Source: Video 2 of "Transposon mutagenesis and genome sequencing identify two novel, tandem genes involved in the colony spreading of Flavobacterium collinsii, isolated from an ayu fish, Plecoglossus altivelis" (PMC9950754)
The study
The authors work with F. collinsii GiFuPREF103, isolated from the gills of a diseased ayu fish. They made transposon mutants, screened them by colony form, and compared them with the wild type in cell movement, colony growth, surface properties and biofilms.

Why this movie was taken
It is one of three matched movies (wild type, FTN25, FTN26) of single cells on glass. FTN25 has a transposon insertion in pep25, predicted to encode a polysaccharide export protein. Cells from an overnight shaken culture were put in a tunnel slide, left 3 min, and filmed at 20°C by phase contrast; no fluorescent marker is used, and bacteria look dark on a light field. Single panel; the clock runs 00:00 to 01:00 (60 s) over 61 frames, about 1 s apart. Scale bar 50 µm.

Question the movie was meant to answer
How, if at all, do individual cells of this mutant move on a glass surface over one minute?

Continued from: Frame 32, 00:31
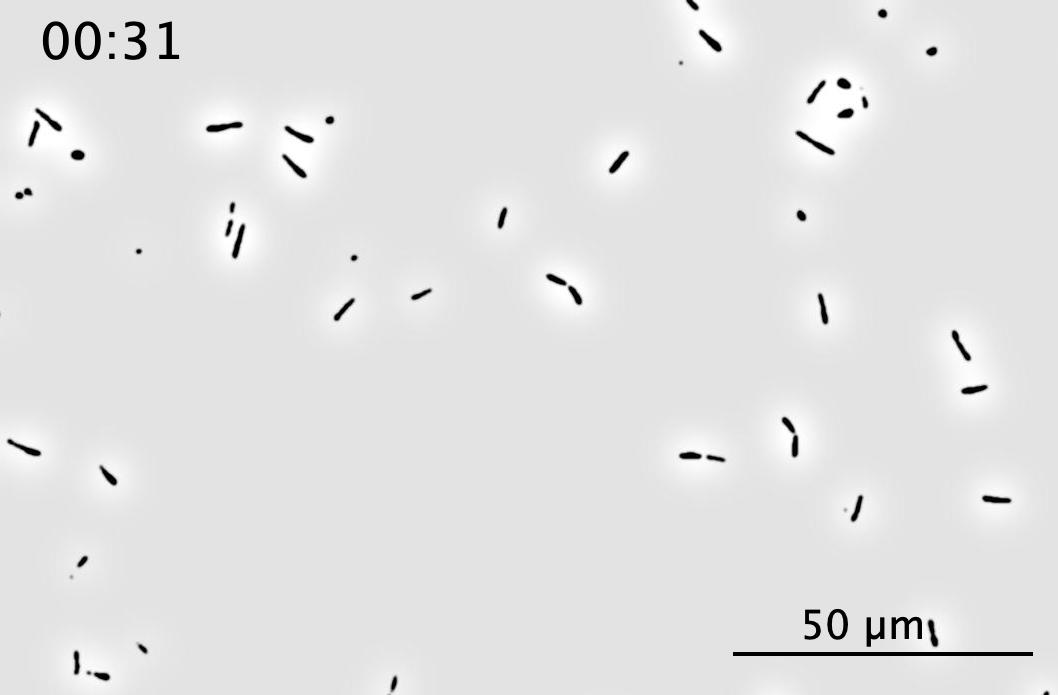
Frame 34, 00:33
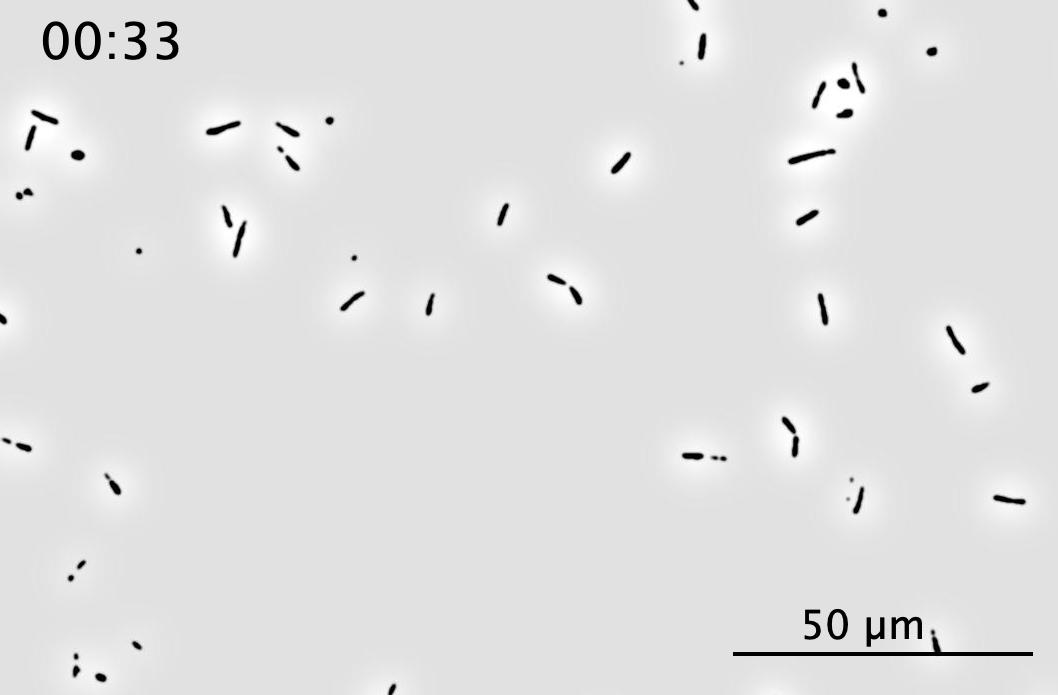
The mutant cells are spending this interval mostly reorienting. The rod that had stood up below the long one lies flat again within 1 s, reaching about 4 µm, with one end near where the compact body sat. Standing up was therefore reversible, probably because one pole kept its hold while adhesins along the body gripped the glass again.

The long rod above it swings by roughly 40° in the same second, then holds its new angle. Two separate isolated rods each swing by 50° or so, one looking very short partway, so its end probably lifted.

In the parallel pair, the cell that slid fills in and splays away from its partner into a V, which again argues against firm side-to-side adhesion. Beside the compact cluster, a speck extends through a broken line into a rod about 5 µm long, probably one cell settling. Steady gliders average about 1 µm/s, slightly slower than before, while the bent body stays put.

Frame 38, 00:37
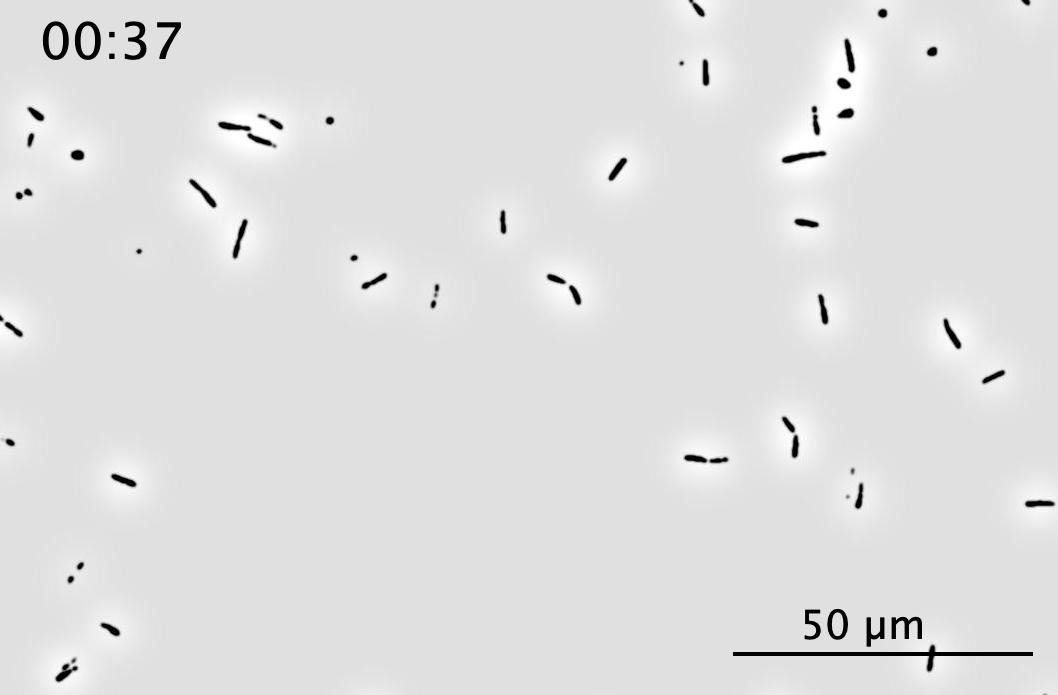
The mutant cells keep gliding, and neighbours separate or meet without being tied together. In the V-shaped pair, one rod leaves its stationary partner at about 1 µm/s. Its leading half first appears as faint spots, then as a separate segment, then joins the rest in a continuous cell about 6 µm long. So the short arm of the V was probably only the part of this rod lying on the glass.

On either side of the stationary compact cells, two rods travel about 3 to 4 µm in opposite directions, which again favours cell-driven motion over flow. At upper left, one rod slips back slightly, then advances roughly 2.5 µm and meets another arriving from below. Probably the balance of pulling adhesins flipped.

The rod that had stood up now lies flat and rocks almost on the spot, about 40° in the first second, so its grips may be pulling sideways or in opposition. Steady gliders cover about 5 µm in 4 s (1.3 µm/s), so the slight slowing did not persist.

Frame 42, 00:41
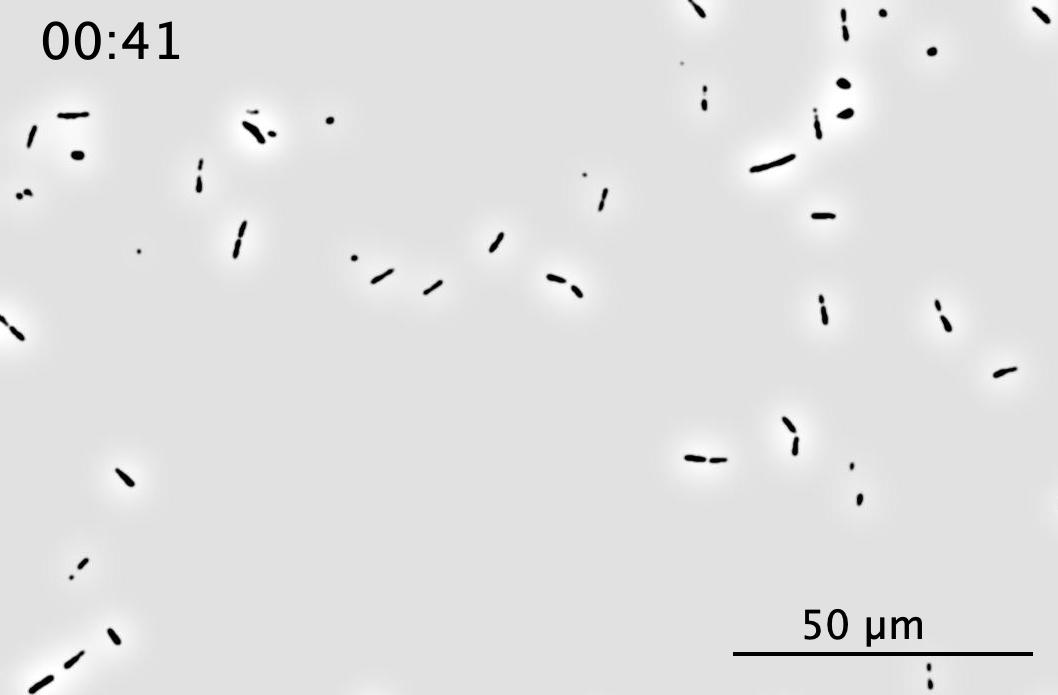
The mutant cells repeatedly lift and come down on a new heading, which may be how they turn sharply. A short isolated rod near the middle shrinks by about a third over 2 s as its trailing part fades, while its leading pole still creeps forward by over 2 µm; within the next second it lies full length again, swung by about 35°. Probably the trailing end lost its grip while adhesins at the front kept pulling, then the body re-engaged. A rod at upper left also shortens before reappearing swung by a similar angle. Another swings through about 60° with little travel.

The cell that rocked on the spot swings again, then glides about 3 µm, so its grips had not locked it for good. The long rod slides clear of its stationary upright neighbour at about 1.5 µm/s after a slow first second, and at lower left two bodies that overlapped end up in line with a gap, so contact still yields to propulsion. Whether those were recent sisters is unclear. Steady gliders cover 4 to 6 µm in 4 s, so the pace is unchanged.

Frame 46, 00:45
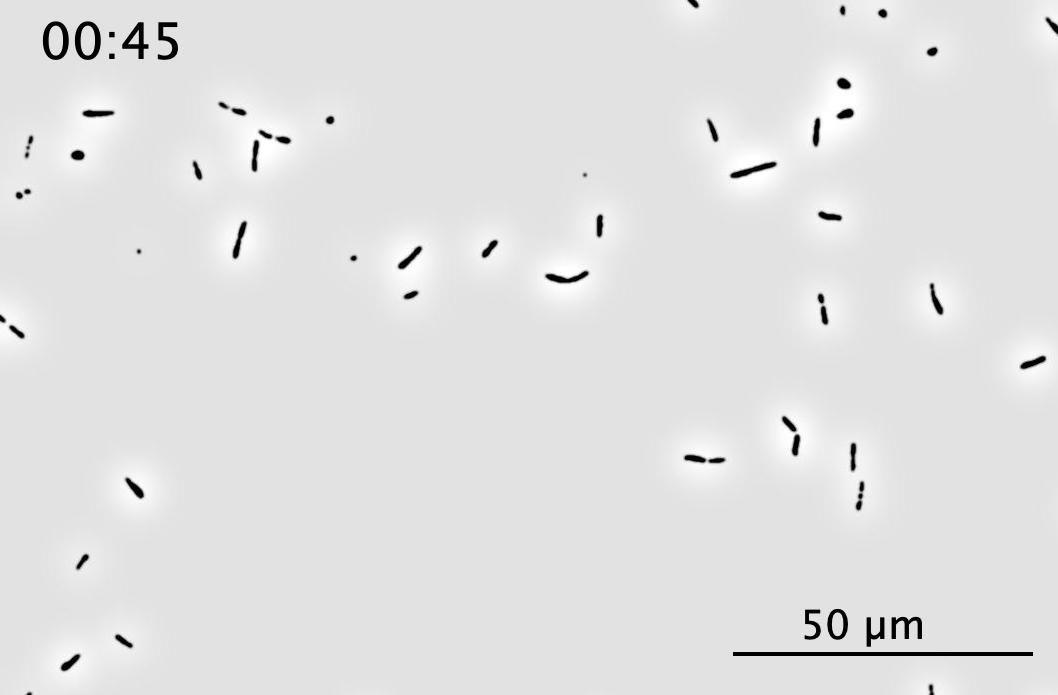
The mutant cells show that their bodies can bend as they move. Near the middle, a two-part body about 7 µm long keeps its outer end almost fixed while the other half swings some 60° over 4 s, closes the gap and ends as one smooth arc. Probably one half stays gripped while adhesins pull the other sideways. A smooth curve favours one flexible cell, or firmly joined sisters, over two separate rods.

At upper left, a crowded mass opens between 00:43 and 00:44 into what appear to be three rods on different headings, so their contact yields to propulsion. At lower left, one rod of the in-line pair glides out of view while the other barely advances, showing they were not attached.

Two compact bodies at right extend to rods about 4 to 5 µm long with little travel, probably settling flat from a tilt. Steady gliders cover about 4 to 5.5 µm in 4 s, while the long rod slows to about 0.9 µm/s.

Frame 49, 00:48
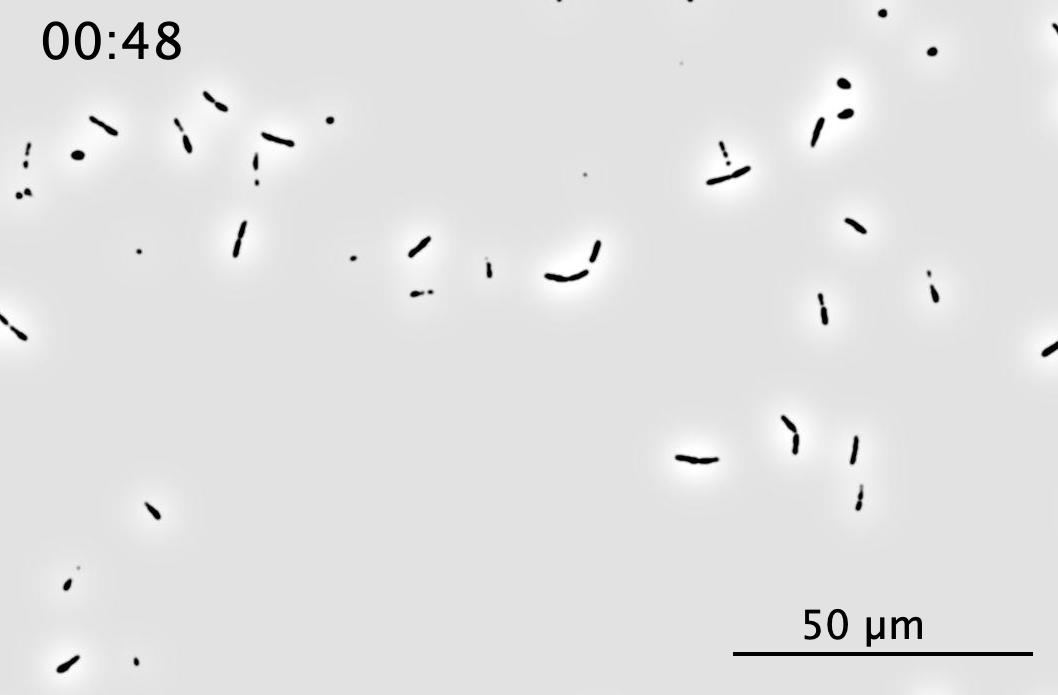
The mutant cells keep gliding, but the bent cell near the middle holds its arc almost unmoved for 3 s. Its bend therefore outlasts the swing that made it, perhaps because adhesins grip at both ends or pull in opposition. A neighbour glides about 4 µm, tilting slightly, until its pole touches one end of the arc.

The long rod had slowed only temporarily: it speeds up each second, from about 0.8 to 1.9 µm/s, as if more adhesins were engaging. A short rod breaks into spots as it travels about 4 µm and meets it. At upper left another covers about 6 µm, among the fastest seen.

Steering can also be smooth: one short rod turns some 25° while advancing nearly 5 µm, so not every turn needs an abrupt release. At lower left, a rod fragments, vanishes, then a speck appears about 4 µm away, probably the same cell largely lifted off the glass, though its identity is uncertain.

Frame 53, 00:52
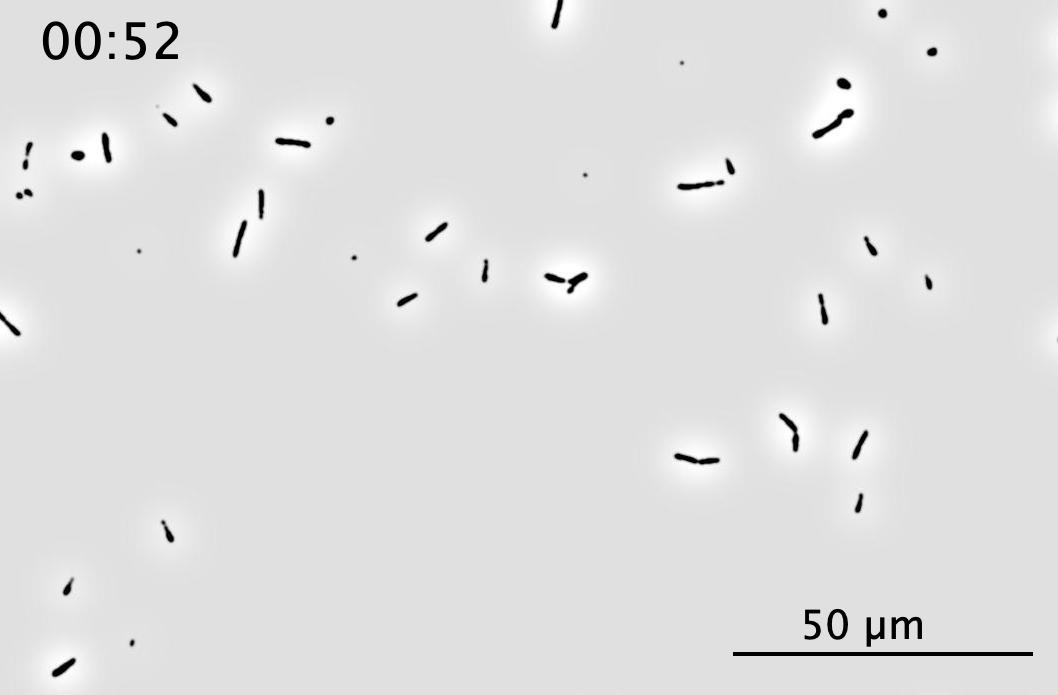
The mutant cells keep gliding, and one now works its way across a neighbour. The rod whose pole met the arched cell travels about 6 µm in 4 s (1.5 µm/s), sliding over or under the arc's end until a short tip shows beyond it. The arc's other end hardly shifts, so contact neither stops the mover nor drags the anchored cell along, though the overlap hides which body lies on top.

Two rods swing abruptly between 00:50 and 00:51: one beside a compact cell at upper left by about 50°, another by roughly 35°, bringing its pole against a compact neighbour. Probably a pole lost its grip in each.

A near-vertical rod shrinks to two spots, then fills in while travelling about 5.5 µm and drawing alongside a stationary rod, so lifting did not stop it. The long rod still covers nearly 5 µm. At lower left, the doubtful speck jumps about 3.5 µm in 1 s, then stays put; it may be the opposite end of one mostly lifted cell touching down.

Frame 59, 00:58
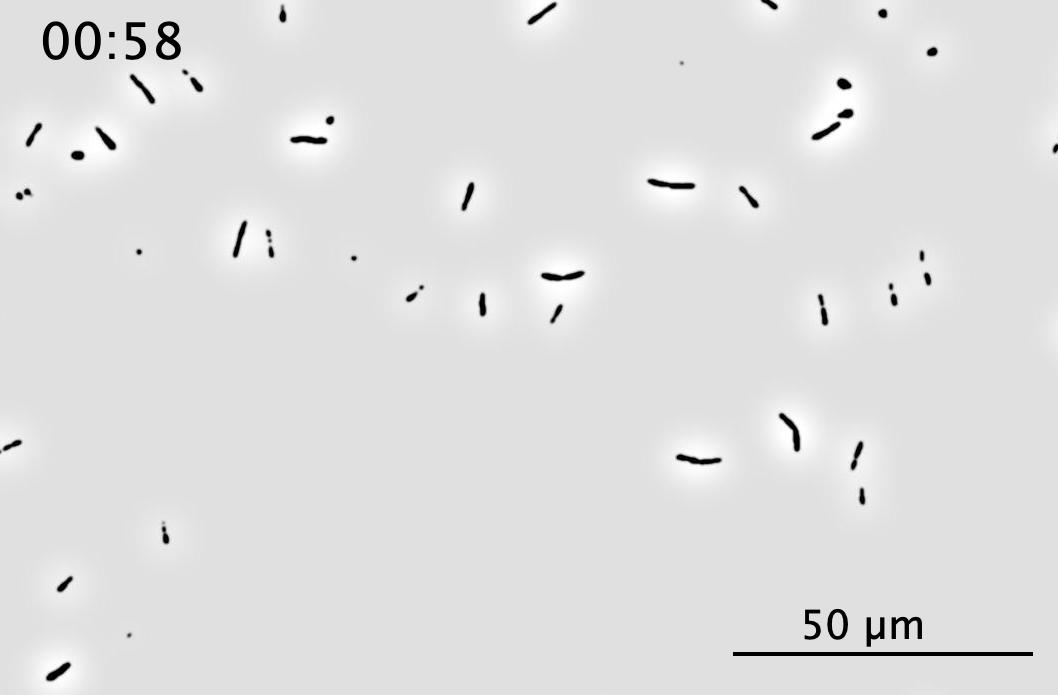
The mutant cells still include strong gliders, though over half the rods now shift little in these 6 s. The cell crossing its arched neighbour gets free: by 00:55 it appears as two spots beyond the arc, then fills in and moves off at about 1 µm/s. The arc closes its gap and stays put, so even an overlapping contact neither trapped the mover nor dislodged the anchored cell.

The long rod hardly advances for 2 s beside the short rod, then resumes as the short one slides past the other way, so any grip between them was temporary. A rod near the top-left compact cell also barely travels until it swings about 60° between 00:54 and 00:55, then turns partway back over 3 s, probably as opposing adhesins regained grip.

One isolated rod curves smoothly by about 30° while covering roughly 8 µm, and another at right covers about 9 µm in 6 s (1.5 µm/s), so propulsion persists late in the minute. The doubtful lower-left speck vanishes and returns nearby; reading it as a cell end remains unsafe.

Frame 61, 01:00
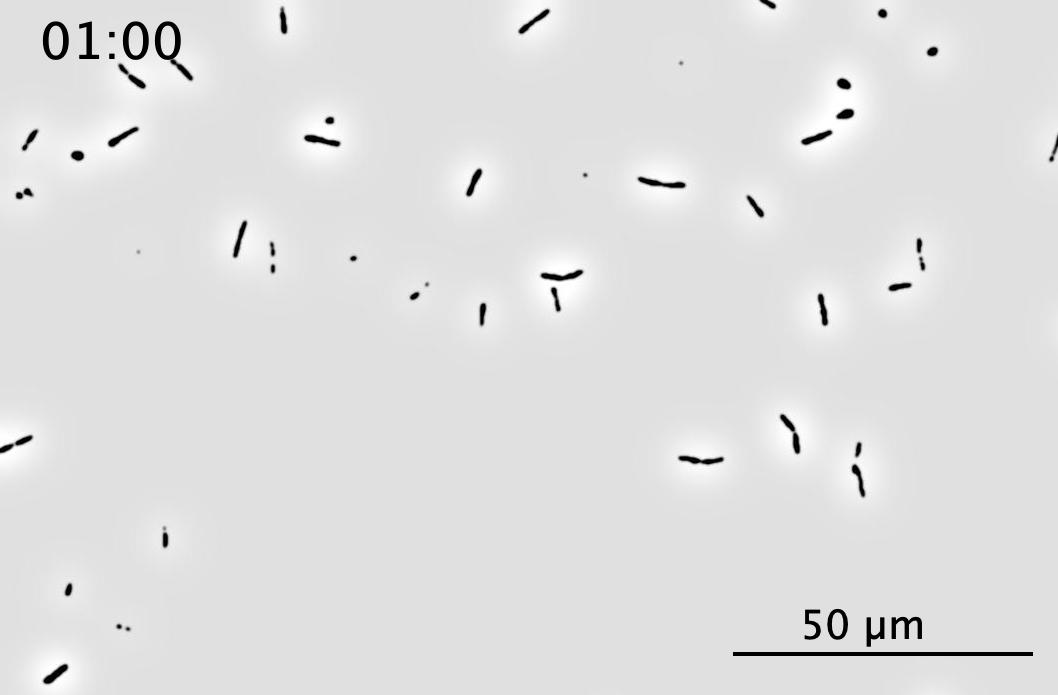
The mutant cells are still gliding and re-gripping the glass as the minute ends. At upper left, a rod beside a compact cell shrinks to a spot within 1 s, then lies down as a rod over 5 µm long turned by about 75°. It probably stood on one pole before adhesins along its body engaged again. At right, a two-spot cell becomes a short rod turned by over 80° in 1 s.

The cell that had slipped free of its arched neighbour glides another 1.5 µm or so away from it, then reverses, covering about 3.5 µm in 1 s and swinging until its pole points at the arc from just over 1 µm away. Probably adhesins pulling the other way took over, as in the earlier reversals. The doubtful lower-left speck briefly extends into a short rod, so it probably is part of a mostly lifted cell.

Steady gliders average about 0.9 to 1.3 µm/s. If this is FTN25, disrupting pep25 does not abolish single-cell gliding; whether it alters speed or turning cannot be judged from this strain alone.

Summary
*F. collinsii* cells crawl over glass without flagella. In the relative *F. johnsoniae*, a proton-driven envelope motor moves surface adhesins along the cell, and adhesins gripping the glass push the body forward (PMC8986121). That machinery is inferred here, since nothing was labelled.

By 00:03 many rods were gliding along their own axes in different directions beside stationary neighbours, so flow was not the main cause. The best gliders made about 1 to 1.7 µm/s, with brief extremes near 2 µm/s, and some still moved at about 1 µm/s at 01:00. They are not typical: over 3 s windows the tracked rods had a median speed near 0.5 µm/s, and in about 30% of windows they hardly moved. Individuals stalled and recovered, and several reversed (00:12 to 00:14, 00:17 to 00:20, 00:59 to 01:00). Many turned abruptly by 30 to 90°, often while shortening. One apparently stood up and lay down again (00:28 to 00:33), probably as adhesins released and re-gripped. Others curved smoothly (00:45 to 00:58). Contacts mostly yielded: one rod crossed a stationary neighbour's pole, backed off, pivoted alongside and slid away (00:10 to 00:37), and another crossed an arched cell (00:48 to 00:58). Several compact bodies and some rods never left their places. Early gaps were mostly flickering contrast, not division.

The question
The cells move by gliding, with stalls, reversals, pivots and smooth turns, while a sizeable minority stay nearly put. The movie answers this clearly for motion on glass: comparing 00:00, 00:03 and 00:06 shows independent travel, and 00:52 to 01:00 shows it persisting. If this is FTN25, *pep25* is not required for single-cell gliding, and the motor and at least some adhesins probably still work.

The matched movies suggest that gliding is weaker here. Measured the same way, rods in the movie listed as wild type had a median of about 1.0 µm/s and hardly moved in 7% of windows; rods in the FTN26 movie resembled these (about 0.4 µm/s, 36%). The answer remains partial: strains are assigned by file order, each is one field, cell density differs, and a slower median mixes slower movers (about 0.8 against 1.1 µm/s) with more stuck cells. Colony spreading and biofilm are not tested here.

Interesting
1. Three two-part or bent bodies stay near their starting places from 00:00 to 01:00, yet flex or rock; one bends into an arc by 00:45. Their halves may be unseparated sisters pulling in opposition. The staying is clear, but the cause is a guess, and the long rod that glides is a counterexample. Membrane and septum dyes, with filming through division, would test it.

2. Rods repeatedly shorten, break into spots and re-form within seconds, often while turning (00:28 to 00:33, 00:58 to 01:00). About 13 to 15% of rod outlines are broken here, against under 1% in the presumed wild type and 2 to 3% in the presumed FTN26. Cells of this strain may be held less closely to the glass, and partial lifting may let them re-aim. The difference is clear, but focus or contrast between recordings could contribute, and a role in steering is unproven. Interference reflection microscopy with labelled adhesins could link contact to turning.

3. Rods slide along or across neighbours without lasting attachment (00:10 to 00:37, 00:48 to 00:58). Weak cell-to-cell adhesion could reflect altered surface polysaccharide. The slipping is clear, but any link to *pep25* is speculative. Contact durations in wild type, FTN25 and a complemented strain would test it.

